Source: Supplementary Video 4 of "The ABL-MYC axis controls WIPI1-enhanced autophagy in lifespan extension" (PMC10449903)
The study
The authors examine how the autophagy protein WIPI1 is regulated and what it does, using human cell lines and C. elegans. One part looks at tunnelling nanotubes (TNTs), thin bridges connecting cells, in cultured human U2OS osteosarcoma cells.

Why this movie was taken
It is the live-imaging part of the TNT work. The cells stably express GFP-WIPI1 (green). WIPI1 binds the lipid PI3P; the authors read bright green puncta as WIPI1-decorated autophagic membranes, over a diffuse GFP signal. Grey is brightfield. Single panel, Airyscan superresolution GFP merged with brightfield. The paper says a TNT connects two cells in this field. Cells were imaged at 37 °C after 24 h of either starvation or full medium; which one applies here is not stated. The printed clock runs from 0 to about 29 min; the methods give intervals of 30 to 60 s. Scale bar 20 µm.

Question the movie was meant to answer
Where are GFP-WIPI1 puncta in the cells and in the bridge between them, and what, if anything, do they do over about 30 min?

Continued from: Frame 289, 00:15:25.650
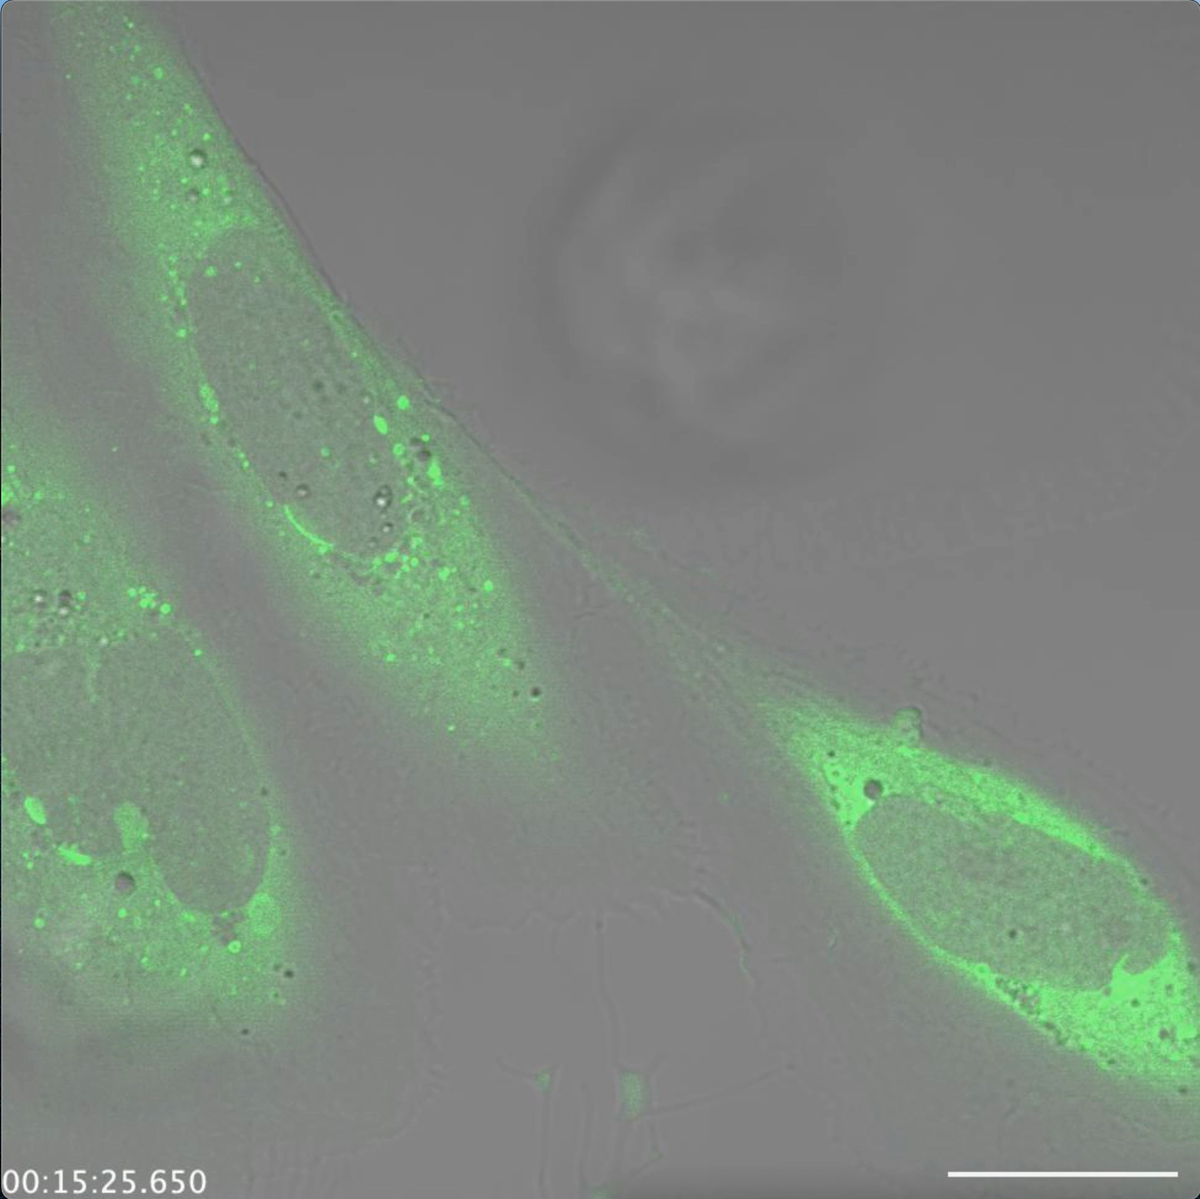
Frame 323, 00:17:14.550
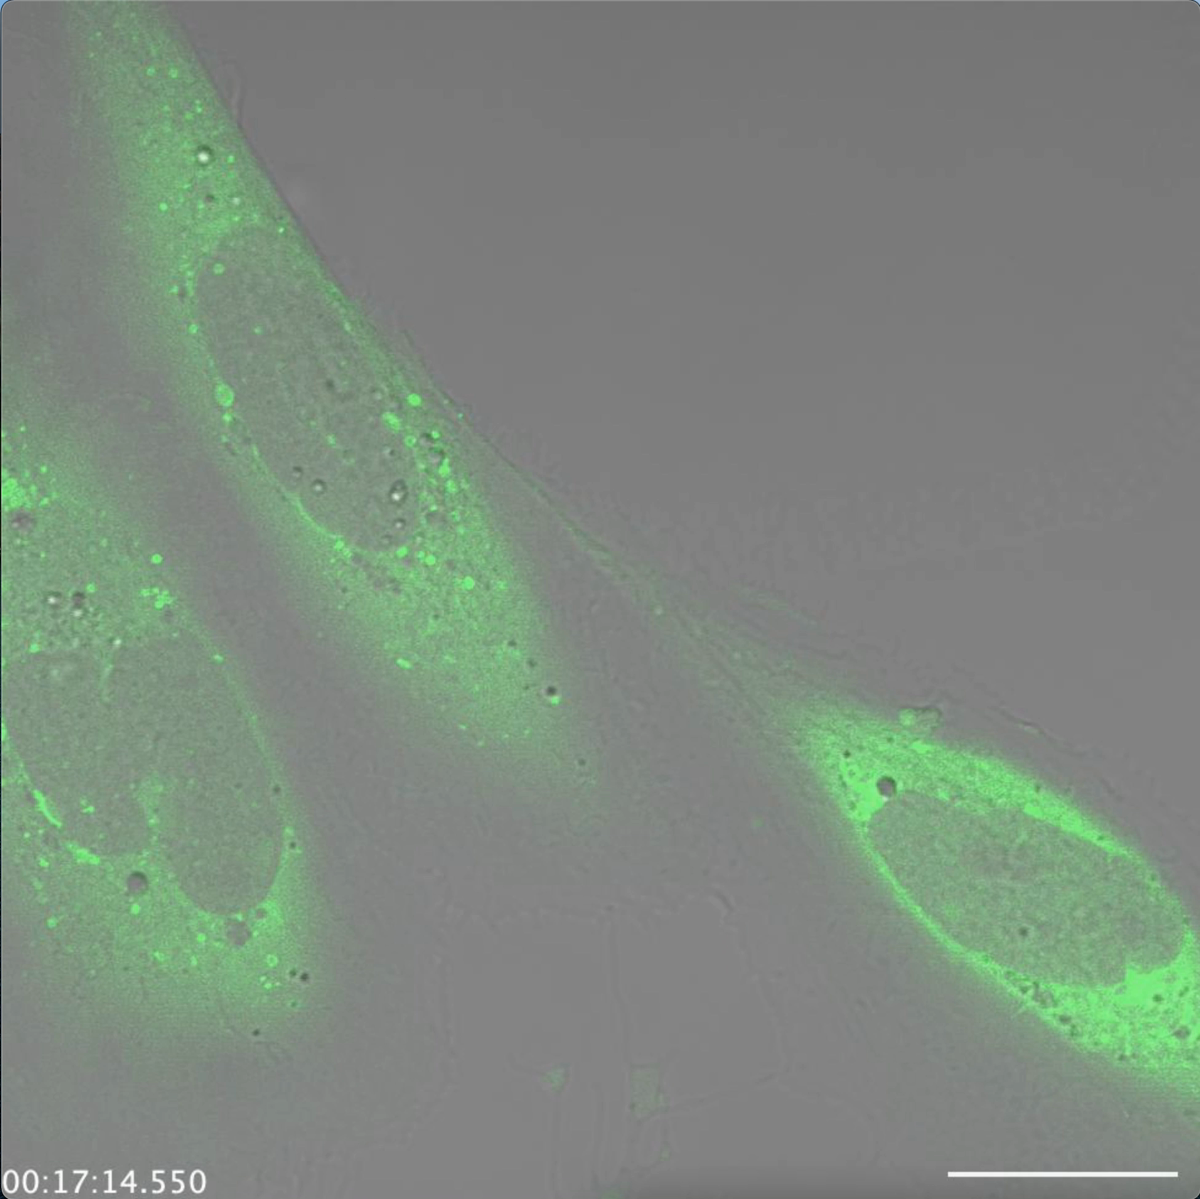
WIPI1 membranes keep being remoulded against the nuclear envelope in both left-hand cells. In the lower-left cell, the compact oval body is drawn out by 17:14 into a line along the nuclear margin, nearly meeting the neighbouring streak. The dim patch persists at 16:20, then fades to a thin seam between two nuclear lobes. This favours cytoplasm in a fold for that remaining patch, though a focus change could also alter its outline.

In the upper cell, the arc at the nucleus's lower pole dims and breaks up, while an elongated body on the flank becomes larger and rounder. WIPI1 release and membrane rounding or fusion could explain these changes, as could rotation or a different optical slice.

The strand persists. A granule carrying WIPI1 lies where it begins to widen at 16:20 and is about 2 µm closer to the right-hand cell at 17:14, with weaker WIPI1, while a granule parked nearer that cell stays where it was. So the drift is shared by neither: granules on one bridge move and rest independently. The right-hand nucleus loses its hook by 16:20, leaving a shallow notch: the indentation is reversible. A thin process beside this cell appears at 16:20 and largely fades by 17:14, probably a filopodium or retraction fibre crossing the focal plane.

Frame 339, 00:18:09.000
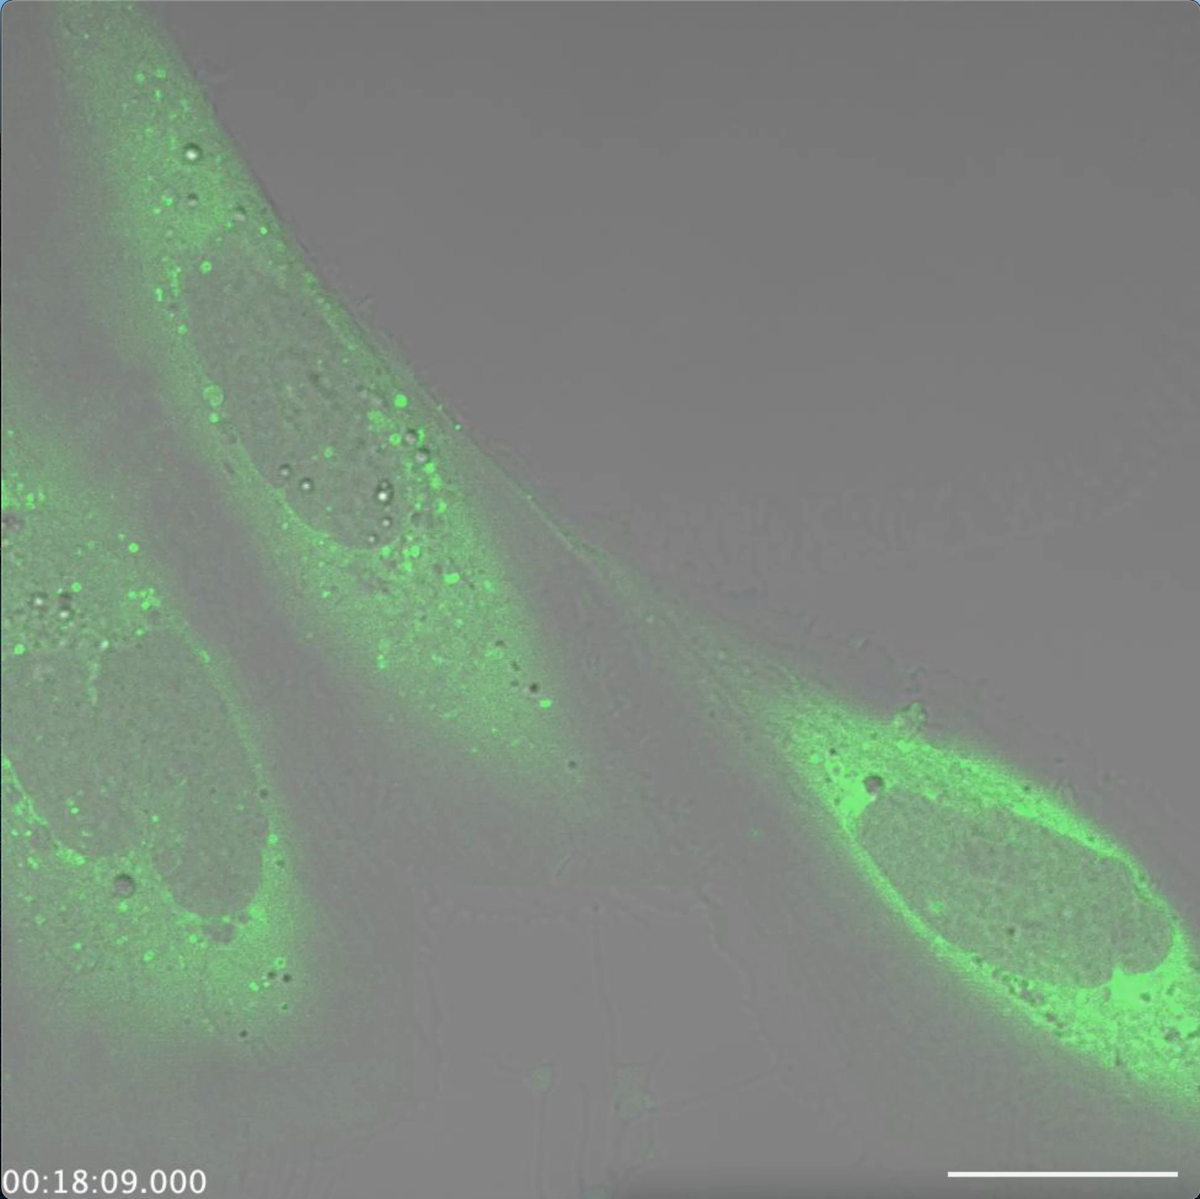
WIPI1-bearing membranes in the right-hand cell look easier to pick out at 18:09, with small puncta and rings at the tapered end facing the strand. They are not newly formed: at lower display gain (Supplementary Video 5) a cluster of bright rings and puncta has sat there since 0:00. The same version shows a rounded WIPI1 body, roughly 2-3 µm across, beside the notch of this nucleus, hidden here by the bright cytosol. A faint WIPI1 patch also appears within this nucleus, probably another shallow pocket.

In the upper cell, the large body on the nuclear flank dims to a pale ring, fitting a vesicle coated on its surface that is losing WIPI1 or being cut nearer its middle. In the lower-left cell, the line along the nuclear margin thins and breaks into spots, and the seam between the nuclear lobes recedes.

In the strand, the granule that was moving toward the right-hand cell slows almost to a stop and its WIPI1 sinks close to background. A bright WIPI1 punctum where the strand leaves the upper cell's flank shifts about 1 µm the same way, too little in one step to call transport on its own.

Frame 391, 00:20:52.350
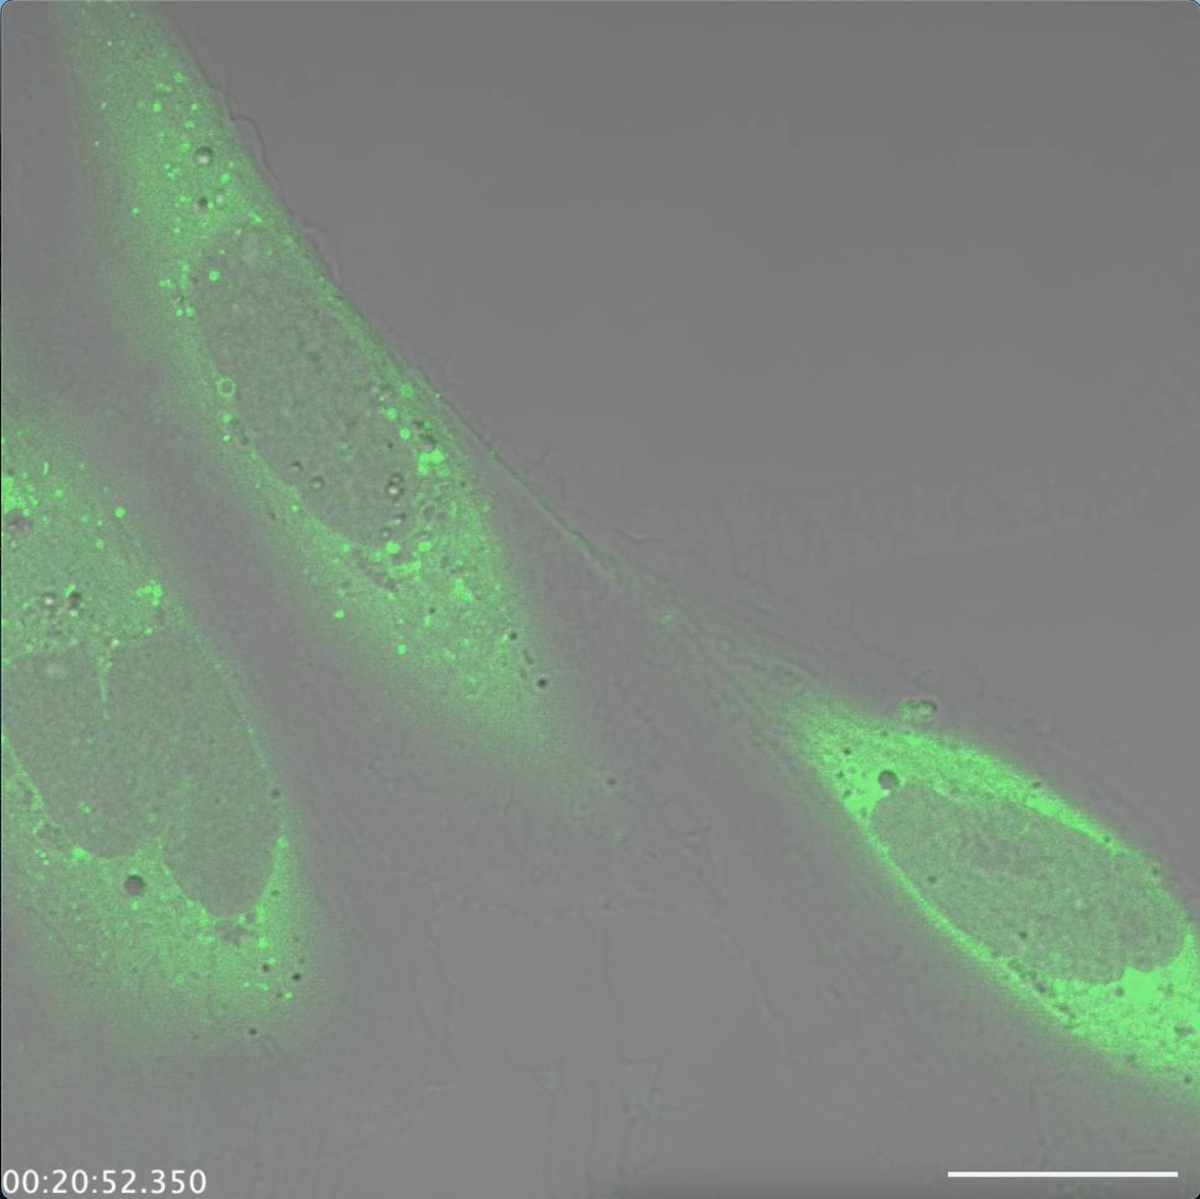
WIPI1 in the upper cell now outlines a vesicle rather than filling it: the large body on the nuclear flank, dimming at 18:09, resolves into a clear hollow ring about 1.5 µm across that persists from 19:03. This supports a surface-coated vesicle, perhaps an enlarged endosome or large autophagic vacuole. On the opposite flank, beads gather into a bright clump by 20:52, through docking, fusion or crowding.

In the lower-left cell, puncta bunch beside the nucleus, while a thin WIPI1-containing spike extends into the cleft at its upper edge, probably cytoplasm in a deepening fold. The right-hand cell's rings and puncta persist at lower display gain (Supplementary Video 5), so their loss of contrast here is not loss of WIPI1 membranes. Its faint nuclear patch is gone by 19:57.

Two things happen on the strand. A WIPI1 punctum on the upper cell's flank creeps toward the right-hand cell, about 3.5 µm between 18:09 and 20:52 (1.3 µm/min). Near the fan, the granule seen in brightfield stays almost still: WIPI1 is barely detectable on it at 18:09 and 19:03 but bright by 20:52. WIPI1 docking onto a resting vesicle would do this; its brightfield contrast changes too, so a focus shift remains possible.

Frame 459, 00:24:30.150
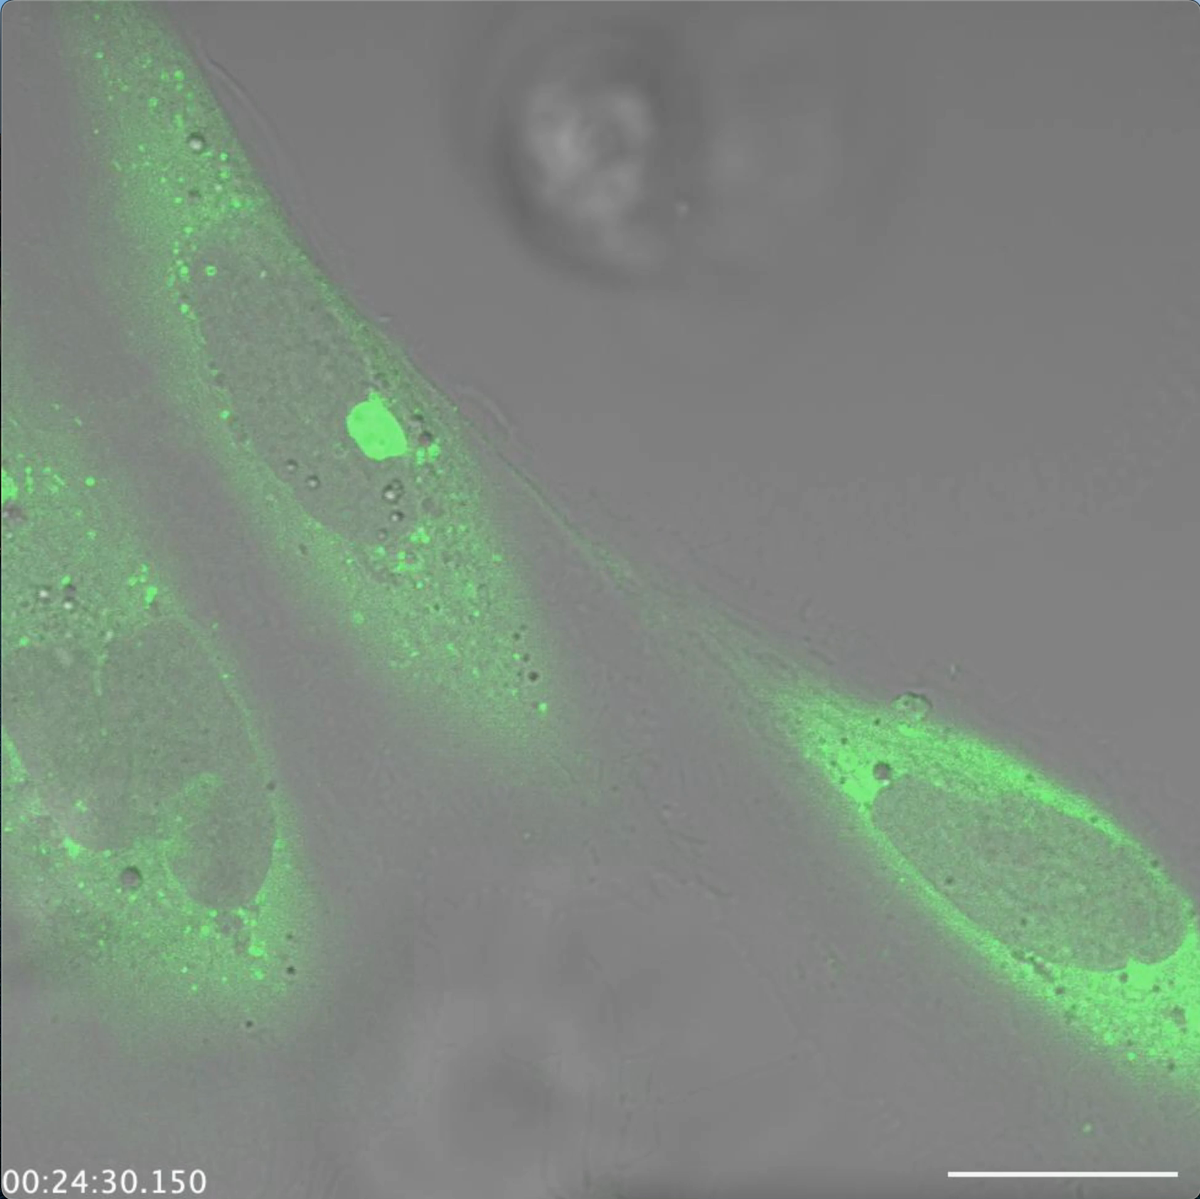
WIPI1 in the upper cell concentrates abruptly into a very large body at the nuclear margin, echoing the event in the lower-left cell around 10 min. The beads there draw into an irregular streak by 22:41; a teardrop about 5 µm long stands in their place at 23:35 and swells to about 6 by 4 µm by 24:30. That is much too large for a single typical autophagosome. It looks solid here, but at lower display gain (Supplementary Video 5) one long edge is brighter than the rest. That fits a WIPI1-coated sheet or cap, cut edge-on along its rim and face-on elsewhere, better than a dense vesicle cluster. Nearby dark vesicles stay recognisable, arguing against a large focus jump, but a body rising into the section is still possible. Recurrence in a second cell makes this look like a repeatable state, its trigger unknown.

The hollow ring on the opposite flank is lost by 22:41. In the lower-left cell, a tongue of WIPI1-containing cytoplasm reappears between the nuclear lobes and lengthens, fitting a reopening fold.

The strand persists. The WIPI1 spot bright near its fan at 20:52 is gone by 21:47. A new WIPI1 punctum enters the stretch on the upper cell's flank at 23:35 and has moved about 1.5 µm toward the right-hand cell by 24:30.

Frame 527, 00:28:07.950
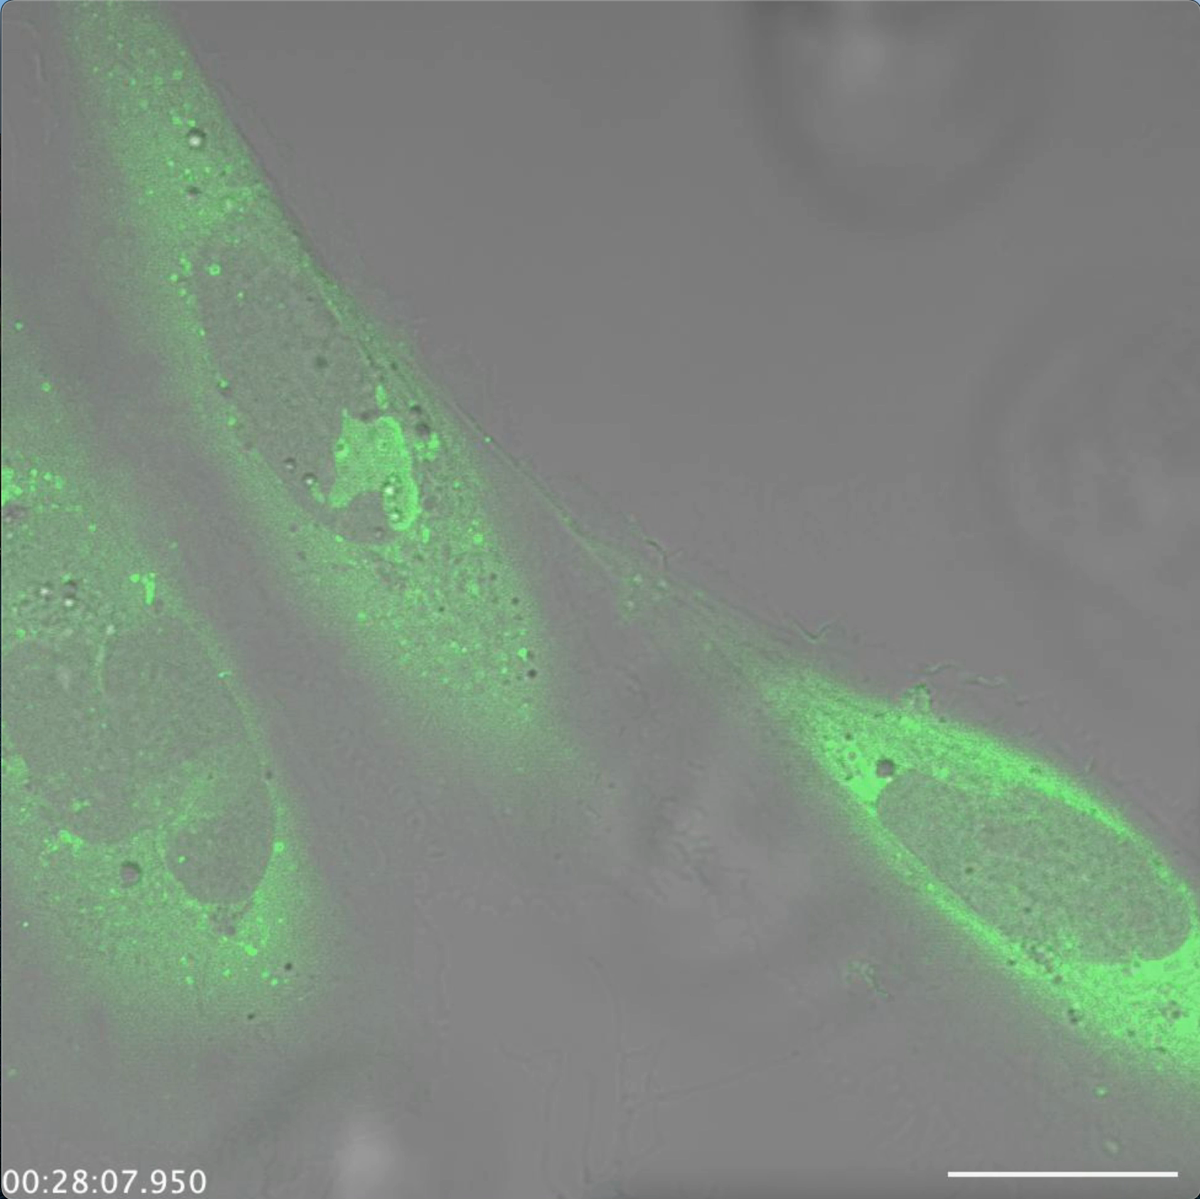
WIPI1 in the upper cell spreads from a compact body into a broad, irregular sheet. The solid mass draws out by 25:24, opens into a dimmer, lobed patch by 26:19, and by 28:07 reaches about 10 µm, its lower lobe curving around brightfield-visible vesicles. Small rings lie within it, and the edge along the nuclear margin stays brighter. This strengthens the membrane-sheet reading over one dense vesicle cluster: probably a WIPI1-bound membrane flattening against the nucleus, although a slice moving through a folded surface could also look like this. Dimming while spreading could be dilution of bound WIPI1 or partial release.

In the lower-left cell, the cytoplasmic tongue between nuclear lobes broadens and brightens by about 25:24 to 26:19, then fades, again fitting a shifting fold. The right-hand nucleus smooths out its notch.

The WIPI1 punctum on the strand's upper-flank stretch keeps moving toward the right-hand cell, about 4 µm further by 28:07 (roughly 1 µm/min), though it is not seen at 25:24. This is the same direction as the earlier moving spots, which argues for a shared transport process rather than random jitter. Spots near the fan at 28:07 may simply have been revealed, since thin fibres come into focus then; no crossing is shown.

